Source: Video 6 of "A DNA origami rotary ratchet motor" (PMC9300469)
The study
The authors build a nanoscale rotor from DNA origami, with a 550 nm arm pivoting on a triangular platform and pedestal fixed to glass, and test how it moves with and without an alternating (AC) electric field along a fixed axis. No cells are involved.

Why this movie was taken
It is part of testing how single particles respond to AC frequency. Left: raw TIRF fluorescence video of one particle in buffer; the bright spot is dye on the rotor arm tip, and the yellow cross is its tracked position. A label gives the field state ("off" or frequency), stepped through 100, 10, 5 and 1 Hz. Right: cumulative angular displacement (degrees, axis ×10^4) against frame number; dashed lines presumably mark field changes. Recorded at 250 frames per second, 16,000 frames, 64 s; only a subset of frames was exported. No scale bar.

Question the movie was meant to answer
Does the rotor arm's angular motion depend on the AC field frequency, and if so how?

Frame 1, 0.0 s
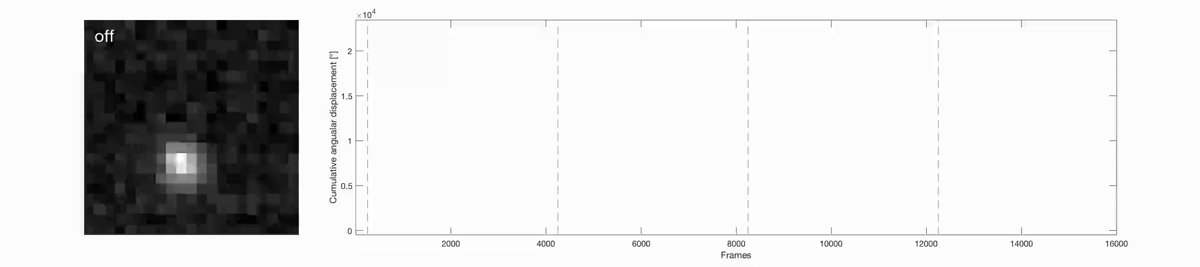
The system is a single molecular machine built from folded DNA: a stiff 550 nm arm pivots on a triangular platform, whose pedestal is fixed to the glass. The arm has no fuel of its own. Water molecules buffet it, so without a field it should diffuse in angle, probably pausing where contacts with the platform make some orientations energetically favourable. DNA is negatively charged, so an electric field pulls on the arm, directly and through the flow of surrounding ions. A field alternating along one axis averages to zero force, so sustained one-way turning would require asymmetry in the arm-platform energy landscape or its alignment with the field, making the device a Brownian ratchet. Stepping from 100 to 1 Hz asks whether net rotation depends on how field reversal compares with the arm's own relaxation and hopping times.

The field is now off, and the dye-labelled arm tip forms one compact spot, so the arm probably stayed near one orientation during this roughly 4 ms exposure, although diffraction would hide small swings. One image cannot distinguish a pause in free diffusion from a stuck arm, and no displacement has been plotted. The first dashed line, near frame 250, suggests about one second of field-free baseline.

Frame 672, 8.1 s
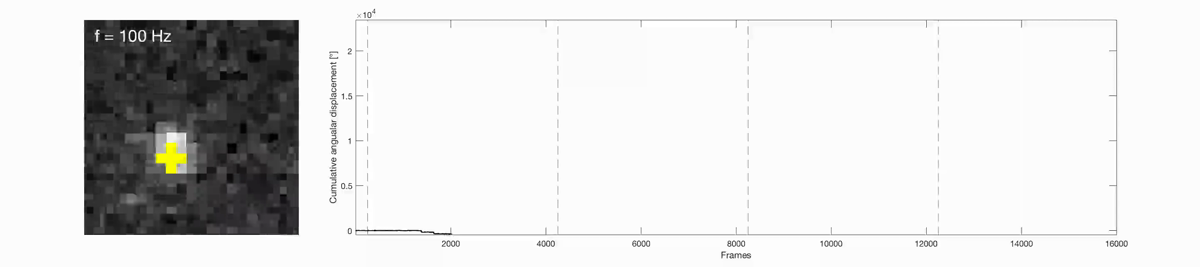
At 100 Hz the rotor hops between two opposite resting angles and gains almost no net rotation: about 700 field cycles yield only around one turn. The dye-labelled tip stays where it sat without the field until about 5.4 s, crosses within about 0.2 s to the far side of the pivot, roughly 180° away, waits there for about one second, and returns to its first angle at about 6.6 s. The cumulative angle falls by nearly half a turn at each crossing and levels off near minus 400°, so the tracking reads the two hops as one backward turn.

Two waits half a turn apart suggest two energy wells on opposite sides of the platform, as described for a related DNA origami rotor (PMC11066961). A driven motor would climb steadily, so these crossings are probably thermal escapes, perhaps aided by the field. Two hops are too few to call a bias, and a fast hop between opposite wells could be counted with the wrong sign.

Within a well the tip wanders by about 20 to 25°, much the same with the field off, so the 100 Hz force probably reverses, after only 5 ms, before drag lets the arm move far. Each 4 ms exposure also blurs much of any rocking.

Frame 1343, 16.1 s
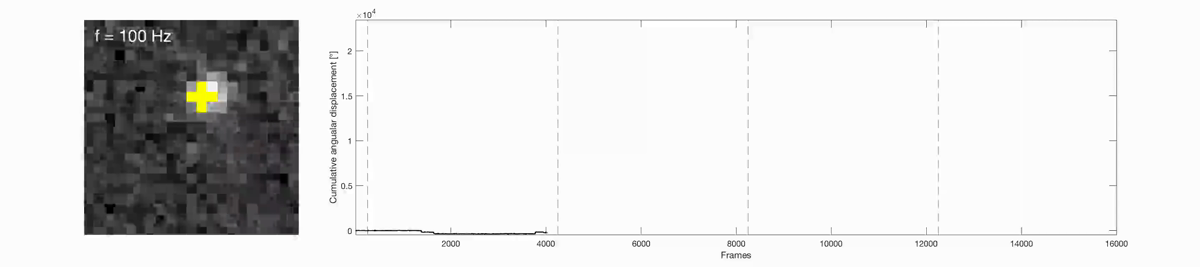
At 100 Hz the rotor still does not run as a motor: its arm waits in one angular range for roughly 8 s, hundreds of field cycles, then swings back the other way. The cumulative angle stays near minus 400° until about 15 s, then rises by roughly 200°, undoing part of the earlier slip and leaving well under one turn of net rotation. The dye-labelled tip wanders only slightly through the wait, then appears toward the opposite side of its range by 16.1 s, so this is a real swing of the arm, and the arm is not stuck.

Long waits, an abrupt step and a reversal of sign fit thermally assisted hopping between energy wells, with the tip's small wandering probably being motion within a well plus localisation noise. The reversal weakens any case for directional bias at 100 Hz, though so few hops cannot exclude a weak one, nor show whether the field aids them.

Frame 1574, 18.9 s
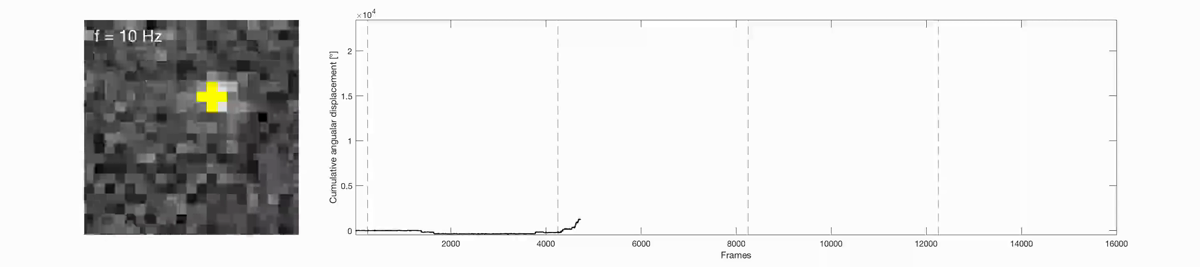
The rotor begins to turn persistently in one direction soon after the field slows to 10 Hz, at about 17 s. In under 2 s the cumulative angle climbs from about minus 200° to about 1,200°, roughly four turns and far more than it netted over 16 s at 100 Hz. The climb starts slowly, pauses, then steepens: about 2.5 turns come in the last half second, or roughly half a turn per field cycle. The dye-labelled tip also crosses to the far side of its range and back, so the arm really is sweeping round.

Each half-cycle now lasts 50 ms, probably long enough for the arm to clear barriers before the force reverses. A field with no net direction cannot choose a sense of rotation, so uneven barriers probably rectify the swings, as in a ratchet. The pause suggests that thermal chance still decides which cycles succeed. Two seconds is short, so a lucky run of hops remains possible.

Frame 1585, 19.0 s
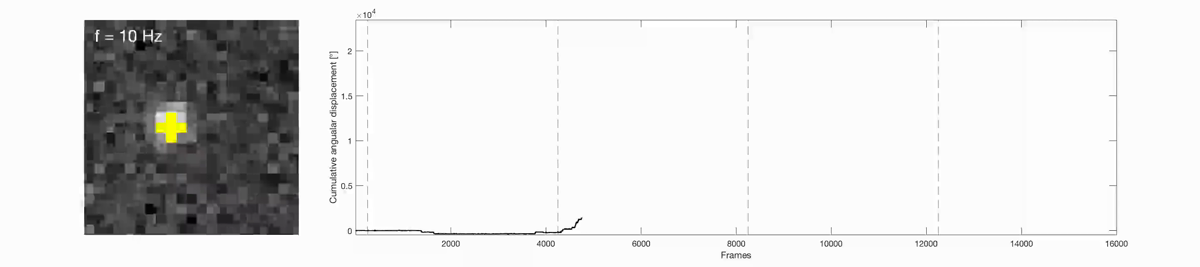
The rotor arm keeps advancing in the same direction but more slowly: in about 0.1 s, roughly one 10 Hz field cycle, it adds something like a quarter turn. The dye-labelled tip moves about 85° round its circle, and the cumulative angle edges up by roughly 100°, so position and count agree. This is below the half-turn-per-cycle pace of the previous half second. It neither confirms nor excludes a lucky run, because a single cycle says little.

The tip was faint and spread out before the move and is compact and bright now. The arm was probably moving through the earlier 4 ms exposure and is now held near one angle, as expected if it sweeps quickly and then waits. Noise or dye flicker could also produce that difference. These two positions alone cannot show which way round the arm went; the sense of rotation comes from the continuous tracking.

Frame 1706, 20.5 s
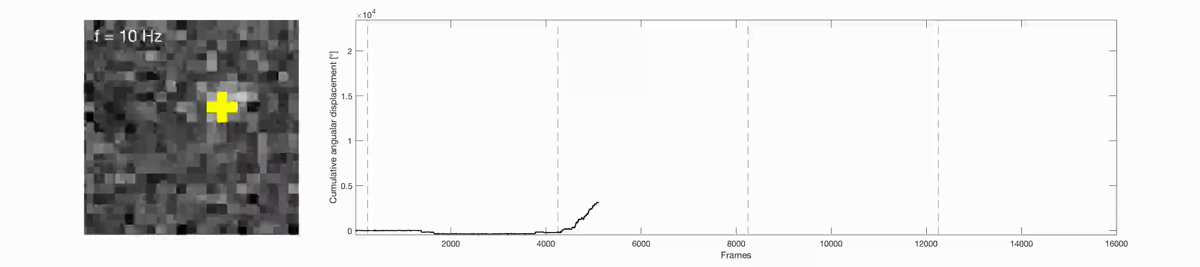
The rotor now behaves as a motor, though an inefficient one: its arm adds roughly five turns in 1.5 s while the 10 Hz field completes about 15 cycles. The cumulative angle rises from around 1,400° to 3,200°, nearly flat for the first quarter second, then steep, then at a more moderate pace. The average is about a third of a turn per cycle, so the half-turn pace noted earlier was a fast stretch. The dye-labelled tip appears at several places around its range, including above, below and to either side of the pivot, as expected for an arm travelling round the full circle.

Thermal noise probably makes some cycles advance the arm and others fail or slip back, while uneven barriers favour one direction. About nine net turns since the switch to 10 Hz make a lucky run very unlikely. The tip signal is weaker in the later exposures, from blur or perhaps bleaching, but random tracking errors should not accumulate steadily one way.

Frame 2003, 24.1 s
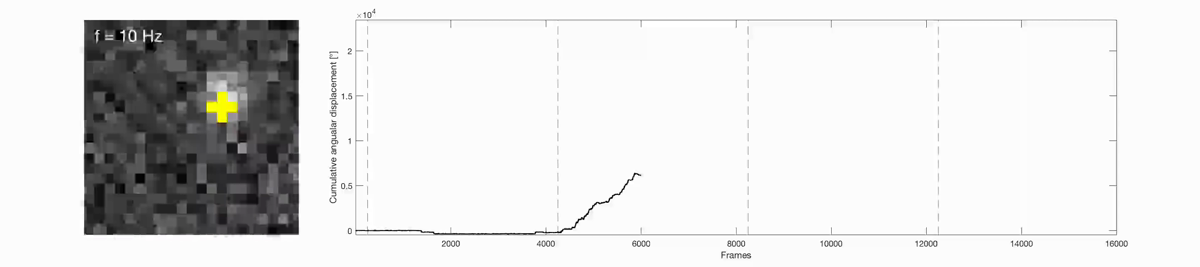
The motor keeps turning the same way but works in bursts, idling for several field cycles before advancing again. Its arm gains roughly eight turns over about 36 cycles of the 10 Hz field, or a bit under a quarter turn per cycle, slower than the previous stretch. The cumulative angle holds near 3,100° until about 21 s, climbs, slows around 22 s, then rises steeply to about 6,300° before stalling with a small dip. During the steep rise the arm again manages roughly half a turn per cycle.

That fast pace is probably what the arm achieves when nearly every cycle clears the barriers. In the stalls it probably rocks in a well, or its forward and backward hops cancel; a transient contact with the platform could also hold it. The dip may be a back-slip or just one swing of the rocking. The dye-labelled tip is distinct again at 24.1 s, so its earlier weakness was probably motion blur or noise rather than progressive bleaching.

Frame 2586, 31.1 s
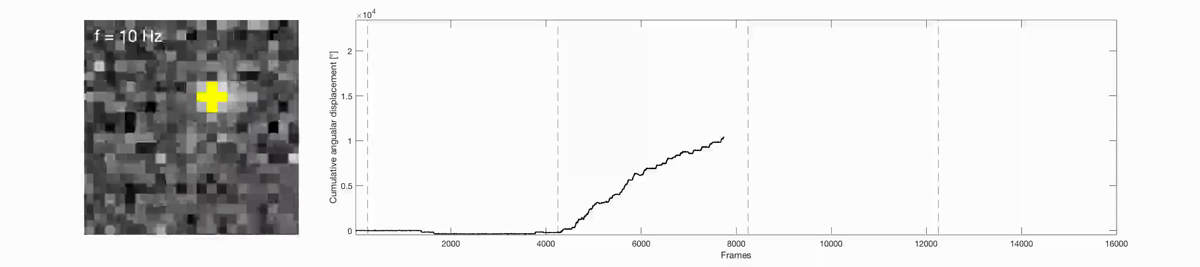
The motor keeps its direction but loses pace: its arm gains about 11 turns over some 70 cycles of the 10 Hz field, roughly a sixth of a turn per cycle. The cumulative angle rises in short steps and plateaus from about 6,300° to 10,400°, almost flat with slight dips near 28 s, then climbing faster. That makes about 30 net turns since the switch to 10 Hz with no sustained reversal, so the ratchet's bias is stable even though its yield per cycle is not.

More cycles now probably fail or cancel. Chance runs could do this, as could a slow change in arm-platform contacts or in the driving conditions. The dye-labelled tip reappears at one region at 28.1 to 28.9 s, 29.5 to 29.9 s and 31.0 s, but between these it waits about half a second or longer on the opposite side, near 27.5 to 28.0 s and 30.0 to 30.7 s. The arm therefore pauses near both of the opposite angles it favoured at 100 Hz, and is stuck at neither. Because snapshots come about once per field cycle, they could also catch a rocking arm repeatedly at the same phase.

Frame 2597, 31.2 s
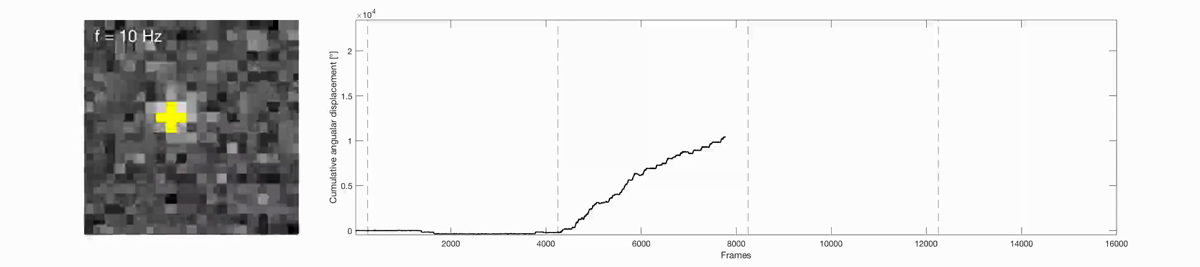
The rotor arm leaves the angle where it had repeatedly been caught and swings well round its circle in about 0.1 s, no more than about one 10 Hz field cycle. The dye-labelled tip shifts from that recurring position to a clearly separate one, much farther than its small wandering during the 100 Hz waits, so this is a real swing of the arm. It supports the earlier reading that the arm rests at that angle without being stuck there.

The cumulative angle rises by only about 100°, near the limit of what the plot resolves. The swing is therefore compatible with one forward hop over a barrier, but also with a rocking excursion that the next field reversal could undo. The two exposures cannot tell these apart, nor separate the field's push from a thermal kick. Such a short interval neither confirms nor reverses the slower pace noted before.

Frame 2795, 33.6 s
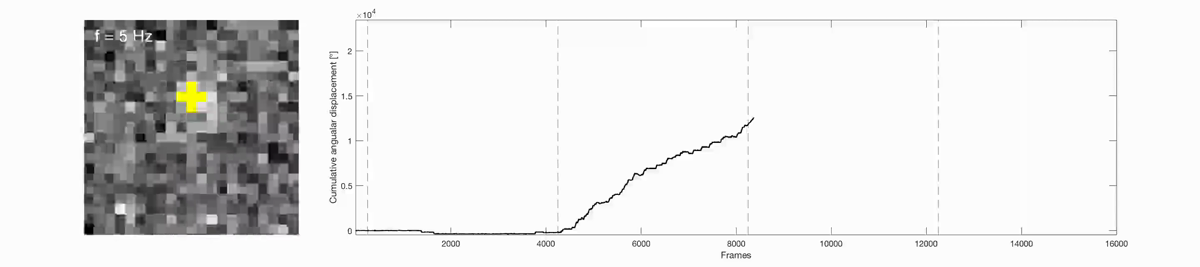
The motor stalls, then recovers its fast pace just before the field slows to 5 Hz. The cumulative angle stays near 10,500° until about 32 s, yet the dye-labelled tip appears at widely separated places during that stall. The arm was therefore not held by a contact: it probably made large swings that cancelled, which favours failed cycles over sticking. It then gains roughly 3.5 turns in the last ten or so 10 Hz cycles, about a third of a turn per cycle, so the earlier loss of pace was not lasting damage to the ratchet.

At 5 Hz, which begins at about 33 s, the arm continues in the same direction, adding about two turns by 33.6 s. With only about three cycles elapsed, its yield per cycle may be higher, perhaps because each 100 ms half-cycle gives more time to clear barriers. But the burst began before the switch, so that gain cannot yet be credited to frequency.

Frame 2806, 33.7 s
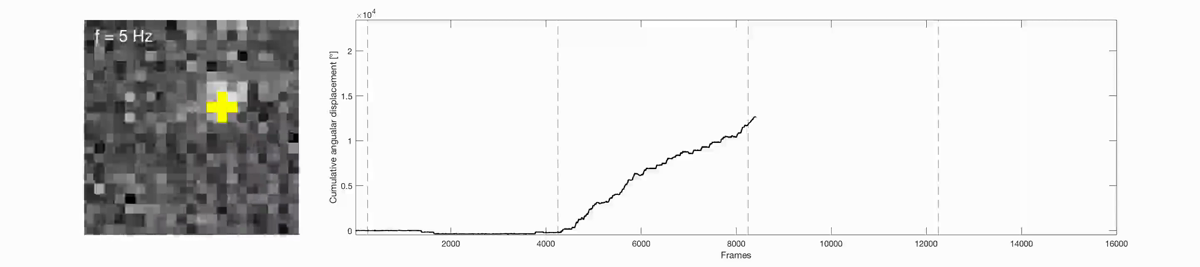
The rotor arm swings strongly and then comes partway back, all within about 0.1 s, roughly half of one 5 Hz cycle. The dye-labelled tip first shifts well across its range, then appears at an intermediate position. The cumulative angle gains only about 100 to 200°, mostly with the first swing, near the limit of what the plot resolves.

This is how a rectified rocking motion should look inside a cycle: the field probably drives the arm forward, then it relaxes or is pushed back toward a well, and only what stays beyond a barrier counts as net rotation. A thermal kick could also cause the return. The tip signal was faint and spread out before the swing, so that starting position is uncertain and the return may be smaller than it looks. Half a cycle cannot show whether 5 Hz improves the yield per cycle.

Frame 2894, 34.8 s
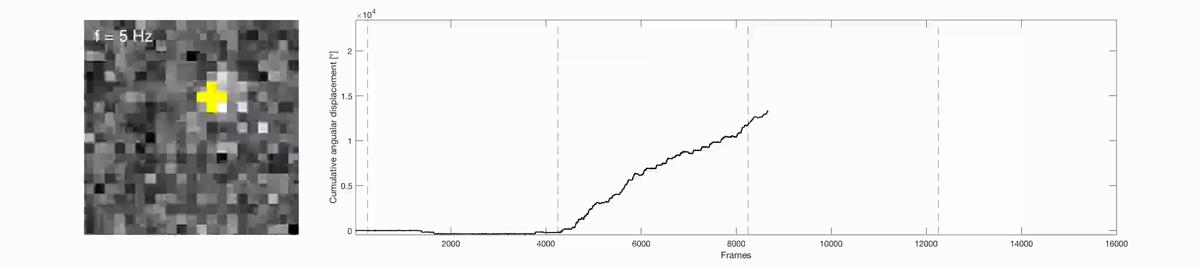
The motor keeps its direction at 5 Hz but again works in a pause and a burst: its arm gains a little under two turns over about five or six cycles, roughly a third of a turn per cycle. The cumulative angle is nearly flat until about 34.2 s, then climbs in small steps from about 12,600° to 13,300°. The dye-labelled tip stays in one part of its range at first, reaches the far side by 34.2 s, then appears back across and round the circle as the count rises, so the arm is really sweeping.

The early cycles probably failed or cancelled, and the later ones cleared barriers. The yield resembles the better 10 Hz stretches rather than exceeding them, so the higher yield suggested just after the switch was probably a carried-over burst. If yield per cycle is similar, halving the frequency should slow rotation per second, but five cycles are too few to establish this.

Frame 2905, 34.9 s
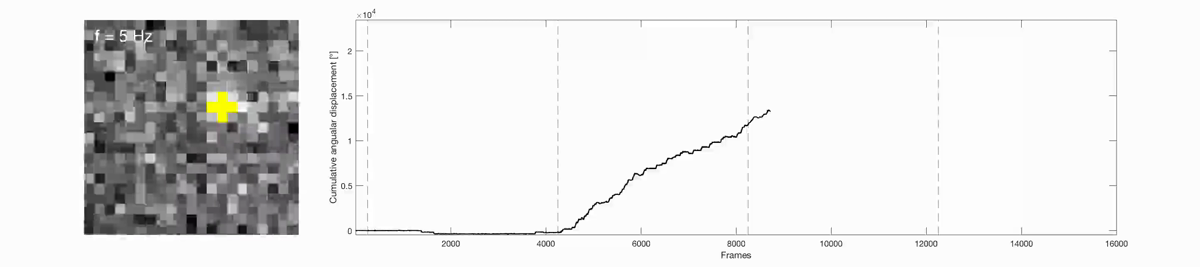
The rotor arm makes a modest forward swing and then slips slightly back, so it gains little or no net rotation over about 0.1 s, roughly half a 5 Hz cycle. The dye-labelled tip shifts a short way, then returns part of the distance while staying on the same side of its range. The cumulative angle rises by at most about 100° and ends with a slight dip, near the limit of what the plot resolves.

This resembles the out-and-back motion seen at 33.7 s, but smaller: the arm probably reached a preferred angle and is now rocking or settling there rather than crossing another barrier. The field's push, a thermal kick or localisation noise from this dim, spread-out spot could each account for part of the shift. The burst has at least paused, but half a cycle cannot show whether it has ended, and says nothing new about the yield at 5 Hz.

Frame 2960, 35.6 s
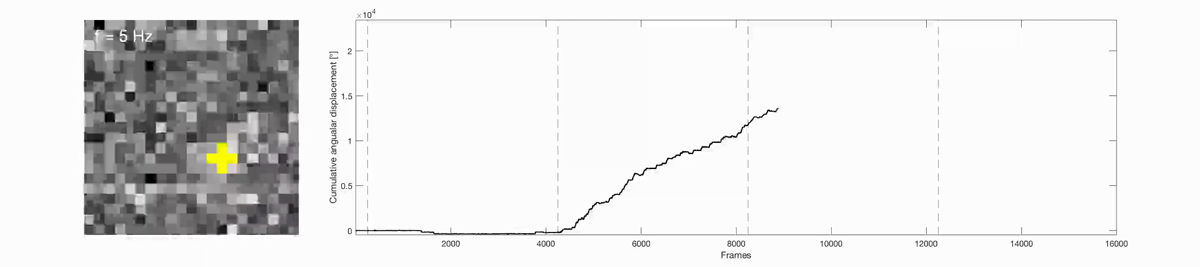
The motor waits at one angle through about two cycles of the 5 Hz field, then completes most of a turn in roughly the last cycle. From 34.9 to 35.4 s the dye-labelled tip keeps appearing on the same side of its range and the cumulative angle stays near 13,300°, so the slight dip before was part of a pause. The tip then appears across the circle at 35.5 s and in a third place at 35.6 s, while the count rises by about 200 to 300°, so the arm really moved on.

The wait outlasts several field reversals, so the arm probably sat in a well whose barrier the field alone did not reliably overcome. At 35.0 s the tip signal is spread along an arc and has no tracked position, perhaps a rocking excursion caught mid-swing, though noise could do this. The net yield, about a quarter turn per cycle, lies within the 10 Hz range, so 5 Hz still shows no clear gain per cycle.

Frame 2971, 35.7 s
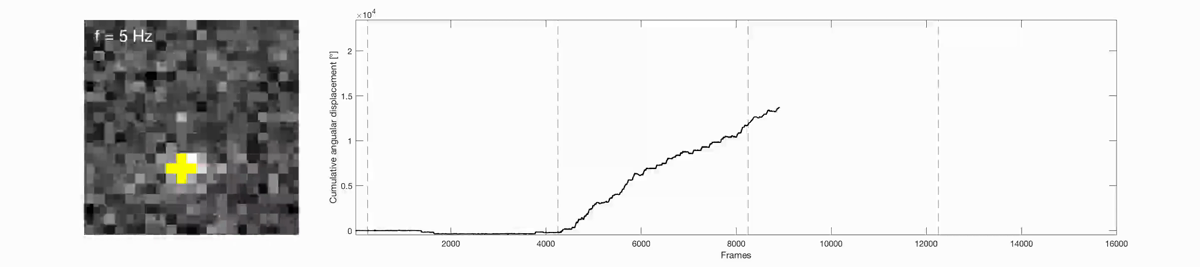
The rotor arm swings on to a new angle and appears to be caught there, continuing the advance that followed its two-cycle wait. Within about 0.1 s, roughly half a 5 Hz cycle, the dye-labelled tip shifts clearly across its range, and the cumulative angle edges up by about 100°, near the limit of what the plot resolves.

The tip signal was faint and diffuse before and is compact and bright now. The arm was therefore probably sweeping during the earlier 4 ms exposure and is now nearly still, either in a well or held by the field at the end of its swing. Dye flicker or noise could also explain the difference, and that diffuse signal makes the third position noted at 35.6 s less certain. The next field reversal could still undo this gain, so it says little about the net yield at 5 Hz.

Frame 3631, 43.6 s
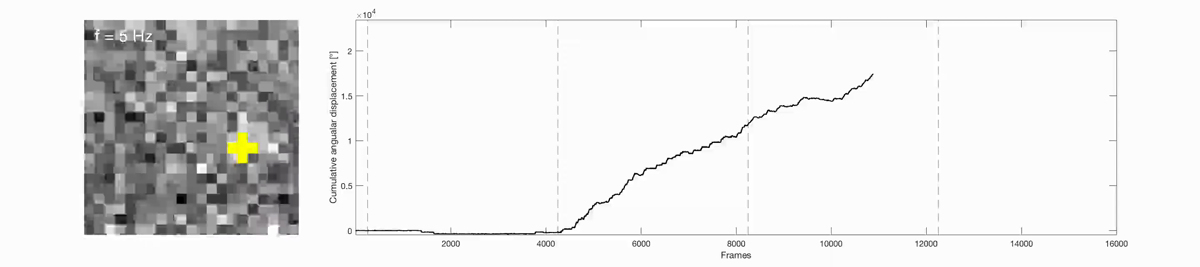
The motor idles for about two seconds at 5 Hz, its arm still rocking with the field, then recovers and turns at a high yield. After climbing to about 14,800° by 38 s, the cumulative angle sags by 300 to 400° over roughly 10 cycles. In this stretch every tracked position of the dye-labelled tip lies on one side of the pivot, and many successive snapshots, about half a field cycle apart, alternate between the two ends of an arc of roughly 90°. The arm therefore follows each reversal but was not seen to cross to the opposite side. Such failed cycles are described as idle cycles in a related DNA rotor (PMC11066961).

The sag amounts to about one backward turn, yet no crossing was caught. Brief backward trips between snapshots could have produced it, as could counting errors where the tip was untracked.

The arm then gains about eight turns between 40 and 43.6 s, about half a turn per cycle after 41 s, and now the tip repeatedly reaches the far side as well. Over 5 Hz so far, it averages nearly 0.3 turn per cycle against about 0.2 at 10 Hz, but turns more slowly per second. Longer half-cycles may help it clear barriers, though this irregularity leaves that gain uncertain.

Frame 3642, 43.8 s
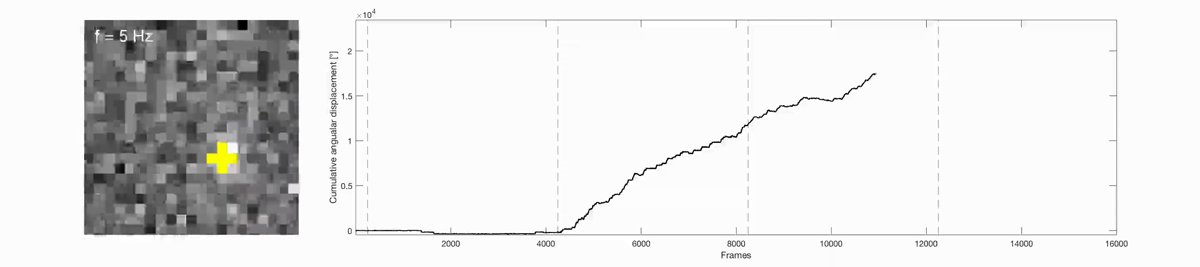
The rotor arm swings to the opposite side of its circle and then most of the way back within about 0.2 s, roughly one 5 Hz cycle, so its fast run pauses. The dye-labelled tip crosses the range by 43.7 s and by 43.8 s lies close to where it began, while the cumulative angle ends nearly level at about 17,400°. A completed turn should lift the trace by a visible 360°, so this was more likely an out-and-back swing than one trip round the circle.

Opposite positions about half a cycle apart suit an arm pushed one way and then the other by the reversing field, though a thermal kick could contribute. This was probably an unproductive cycle: the arm moved freely, but the return stroke was not rectified. The tip signal is dim and noisy, so the exact angles are uncertain, and one such cycle does not show that the run has ended.

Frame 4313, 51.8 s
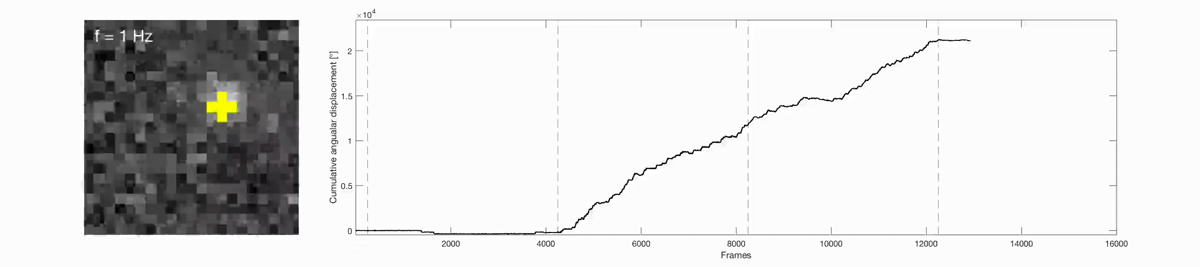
The rotor turned steadily through most of the remaining 5 Hz block, then stopped gaining net rotation, and it has stayed stalled for nearly three 1 Hz cycles. The cumulative angle climbs from about 17,400° to 21,000° by about 48.3 s, so the unproductive cycle noted before was brief. After a half-second pause it adds roughly 200° around the switch and then stays flat near 21,100°. Over the whole 5 Hz block, the arm averages about a third of a turn per cycle against 0.2 at 10 Hz, but turns more slowly per second.

At 1 Hz the arm stays on one side of the pivot. About nine snapshots fall in each field cycle, and every tracked tip position lies within one arc, with a scatter like that of the waits at 100 Hz. The arm therefore does not swing out and retrace its path at each reversal: it sits in one of its two wells and shows no visible response to the field. The field may act more weakly on the arm at 1 Hz, for example if ions have time to screen it, or the arm may be stuck. The pause before the 1 Hz switch lasted only two or three 5 Hz cycles and resembles earlier idle stretches, so it is weak evidence for sticking.

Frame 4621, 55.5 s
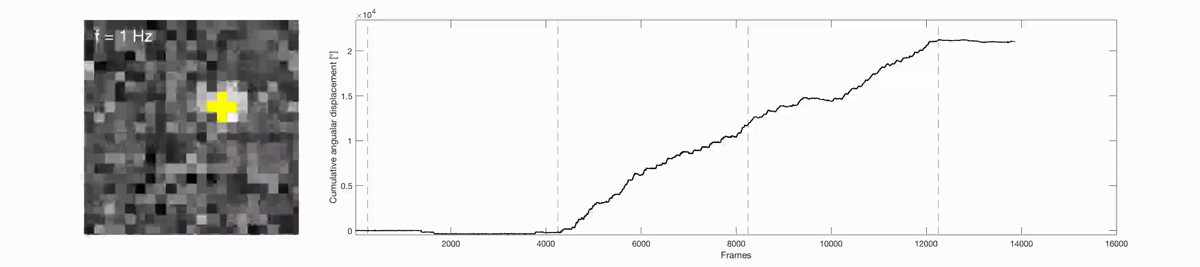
The rotor arm remains in one well at 1 Hz, and over nearly four field cycles the cumulative angle slips by only about 100 to 200° from about 21,100°, without net gain. The dye-labelled tip stays within about 45° of its resting angle in every tracked snapshot but one. At 54.9 s the arm makes a single brief excursion of about 110°, and by the neighbouring snapshots, 0.1 s away on either side, it is in its usual place.

That excursion shows that the arm is not permanently locked to the platform. It lasts far less than a 500 ms half-cycle and does not recur at each reversal, so it was probably a thermal escape attempt rather than a stroke driven by the field. With about nine snapshots per cycle, a regular swing with the field would have been visible, and none is seen. Rectification therefore fails because the arm hardly follows the field, not because large forward and backward strokes cancel.

A weaker effective field at 1 Hz would explain this, as would intermittent contact holding the arm near the well. The diffuse, untracked tip signals at 53.0 and 53.8 s leave those few angles uncertain, but the 53.0 s signal still lies near the usual side.

